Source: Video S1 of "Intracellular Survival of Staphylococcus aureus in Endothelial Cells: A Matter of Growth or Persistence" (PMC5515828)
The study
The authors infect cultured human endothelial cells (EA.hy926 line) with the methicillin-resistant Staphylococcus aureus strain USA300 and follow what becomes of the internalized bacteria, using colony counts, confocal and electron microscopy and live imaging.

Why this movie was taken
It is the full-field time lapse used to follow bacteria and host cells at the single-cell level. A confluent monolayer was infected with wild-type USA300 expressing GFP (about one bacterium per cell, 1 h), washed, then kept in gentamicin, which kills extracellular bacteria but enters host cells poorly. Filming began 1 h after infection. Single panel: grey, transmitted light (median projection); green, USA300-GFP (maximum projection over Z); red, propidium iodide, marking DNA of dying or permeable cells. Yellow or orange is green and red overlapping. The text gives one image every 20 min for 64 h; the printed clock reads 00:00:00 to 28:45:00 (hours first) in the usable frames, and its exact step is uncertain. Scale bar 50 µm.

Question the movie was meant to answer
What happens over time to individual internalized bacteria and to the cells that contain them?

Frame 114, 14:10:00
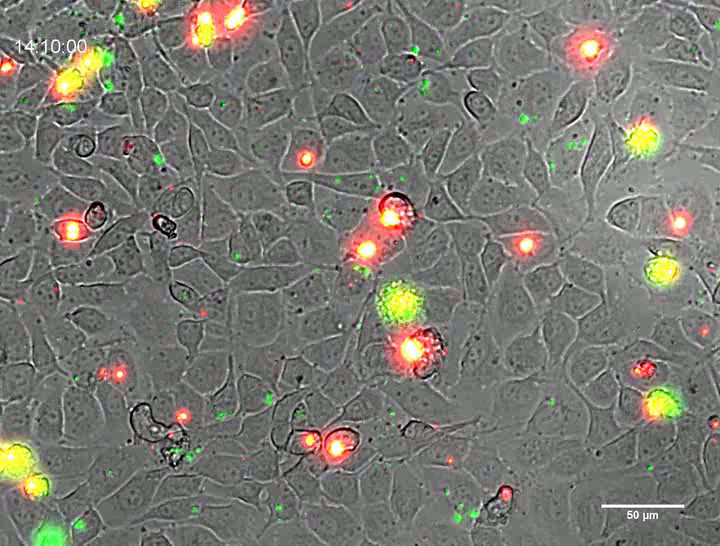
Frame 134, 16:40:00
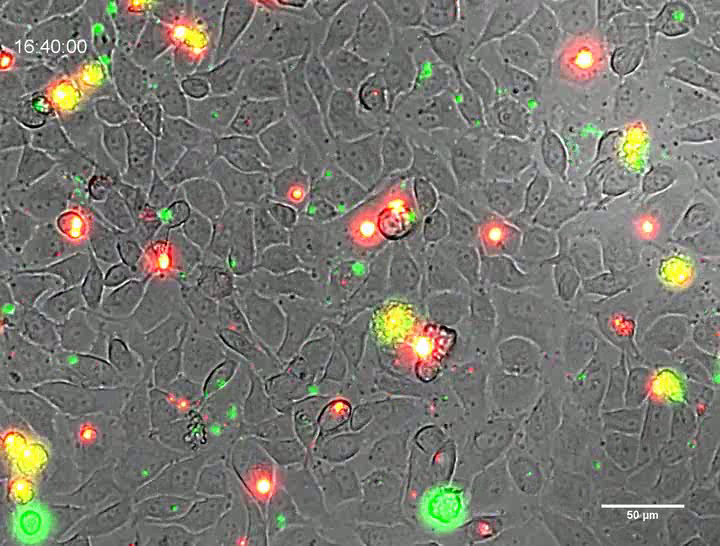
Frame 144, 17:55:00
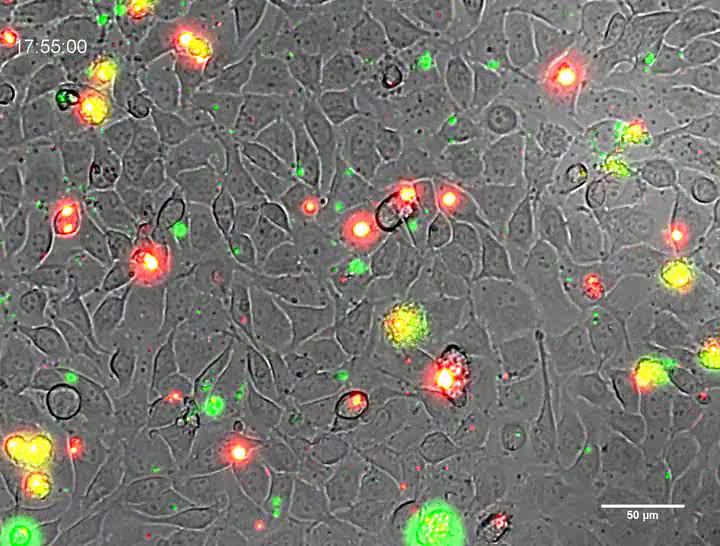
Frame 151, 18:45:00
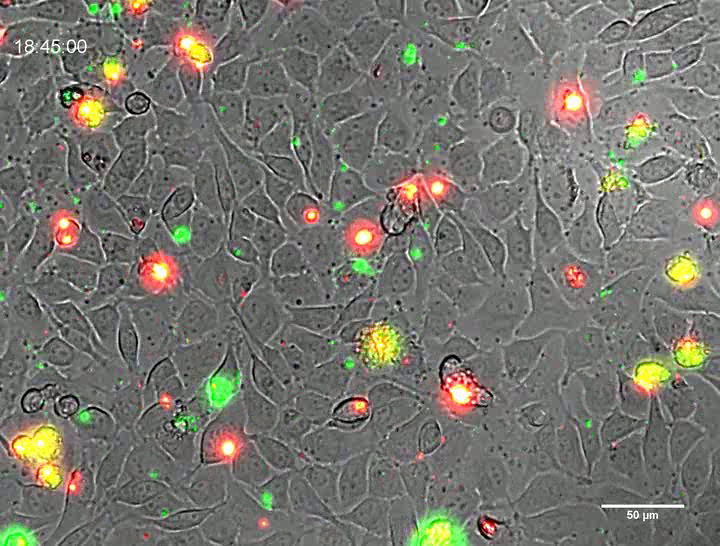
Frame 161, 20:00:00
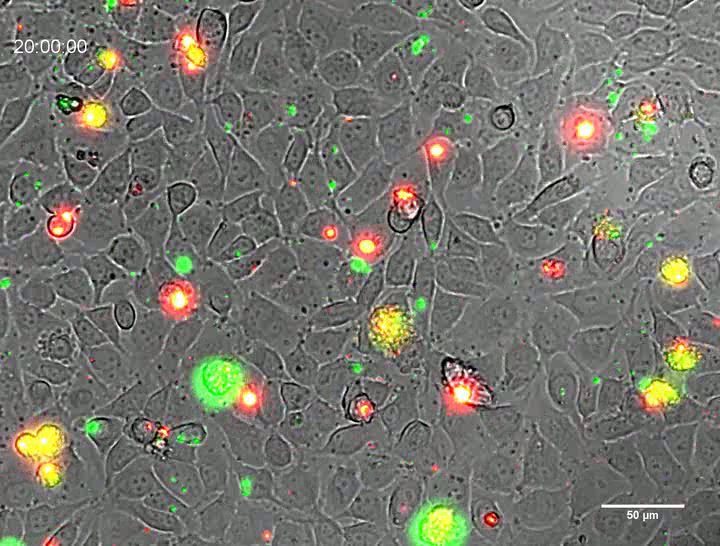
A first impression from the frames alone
Late bacterial regrowth may come as a clustered second wave, not as independent events. Frames: after roughly 9 h with no new large masses, GFP starts or resumes expanding at about five separate places between about 14:35 and 17:55, while older dye-positive masses do not expand. My summary called reactivation asynchronous, but four of the five onsets fall within about an hour or two. Inference: a shared trigger is possible, such as falling gentamicin activity, medium change or depletion, host stress, or a timer running from uptake. Alternatives are chance, or a focus or exposure change that makes spots brighter, although the stable old masses partly argue against the latter.

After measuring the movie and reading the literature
Late bacterial growth looks staggered, not one wave
In one filmed field, 2 of 6 late Staphylococcus outgrowths filled their host cells in the proposed 14.5-18.4 hour wave and 4 of 6 came at 26-34 hours, so a shared trigger is not supported, although six events are too few to exclude a weak one.

Two tests that would settle this claim cannot be run: no second wild-type field exists among the files, and no medium or antibiotic change was filmed. The timing test that can be run has low power for a small wave: 8% for three of six events, 32% for four. What follows rejects a dominant wave only.

The reader saw a lull and then several clusters brightening between about 14:35 and 17:55. The lull and rise are real. The movie holds 70 images 25 min apart; green-only area bottoms near frames 110-120 and more than doubles by frame 142. Old masses dim meanwhile, so exposure is not the cause.

The five sites are not five like events. Two are fast outgrowths about three hours apart, with areas doubling in roughly 25-40 min. One is an edge host that was already large by 11 h and is partly cut off by the border. Two are slow clusters: one appears to be the authors' Figure 3C, transient growth controlled by the host, and one plateaus beside a corpse.

The later history came from Video 5, labelled as the mutant but equal to Video 1 in 69 of 70 images, and continuing to 64 h. An early cohort fills its hosts at 2.9-7.5 h. Six later outgrowths follow at 15.4, 18.3, 26.7, 28.8, 32.9 and 33.8 h. Two of six lie in the proposed window, against 0.87 expected (p = 0.21), and the times do not differ from an even spread (p = 0.46). Using earlier onset times, the densest group falls near 26 h instead. The same test does find the early cohort (p = 0.011).

Some measurements lean the other way. The count in the window exceeds expectation in each version. Small-cluster growth starts number seven there, about four after three red corpses are removed. The gap before 15.4 h is borderline under one event list (p = 0.054). Three of six late growers start beside dead-looking cells, which local reseeding would explain, though proximity was not tested.

Seen: staggered late outgrowths in one field. Untested: what starts them, and whether late masses descend from the first uptake. The paper shows mixed fates without onset times in any of its five figures. Replication after variable delays is already measured in over a thousand osteoblasts. The useful by-product is the apparent misfiled Video 5.

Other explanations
(1) Local reseeding from burst or dying hosts, about 13%. For: 3 of 6 late growers (lower-left cluster, and those at 26.7 and 28.8 h) start beside granular or rounded dead-looking cells. Against: 50 µg/mL gentamicin outside; uptake never seen; dead cells are common, and proximity was not tested against chance.
(2) Shared trigger (gentamicin decline, medium depletion, timer), about 10%. For: rise in total green; count above expectation. Against: 4 of 6 late events come at 26-34 h; text reports gentamicin throughout and no medium change. A trigger reaching only a few cells is not excluded.
(3) Focus, exposure or display, about 2%. Against: old masses fall while new ones rise.
Contributing, not a full explanation: image-edge cropping for the edge host, and an already-yellow object drifting in at the right at about 17 h.

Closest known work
Nearest, PMC12478902 (opened, Results read): live imaging in osteoblasts, 24 h, 1005 infected cells. Replication starts after variable delays and throughout infection; fast phases mostly last 3-5 h; slow, aborted and arrested forms occur. Same: staggered starts and mixed fates. Differs: host, strains, lysostaphin, 24 h only. Left as new here: only the timing of 6 late events to about 34 h in endothelial cells, one field.
PMC4778410 (opened, passages): macrophages, cycles of lysis and re-uptake, late replication at 24-72 h; supports the reseeding rival as a kind.
PMC8156000 (opened, passages): re-emergence from endothelial cells by counts; no single-cell timing seen in those passages.
PMC5515828: source paper, opened.
PMC7198484 (not opened, search abstract only): reversible intracellular persisters under antibiotic.

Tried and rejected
Exposure/focus artefact (old masses dim). Video 5 as mutant control (same field). Raw automatic count of 7 growth starts as evidence for a wave: 3 are dye-positive corpses. Tracker restarts of existing masses as new onsets, removed by hand, so the event list is partly manual and was made knowing the question. The 9-36 h test range was chosen after seeing the data. Areas are from compressed, display-level projections, not bacterial counts.

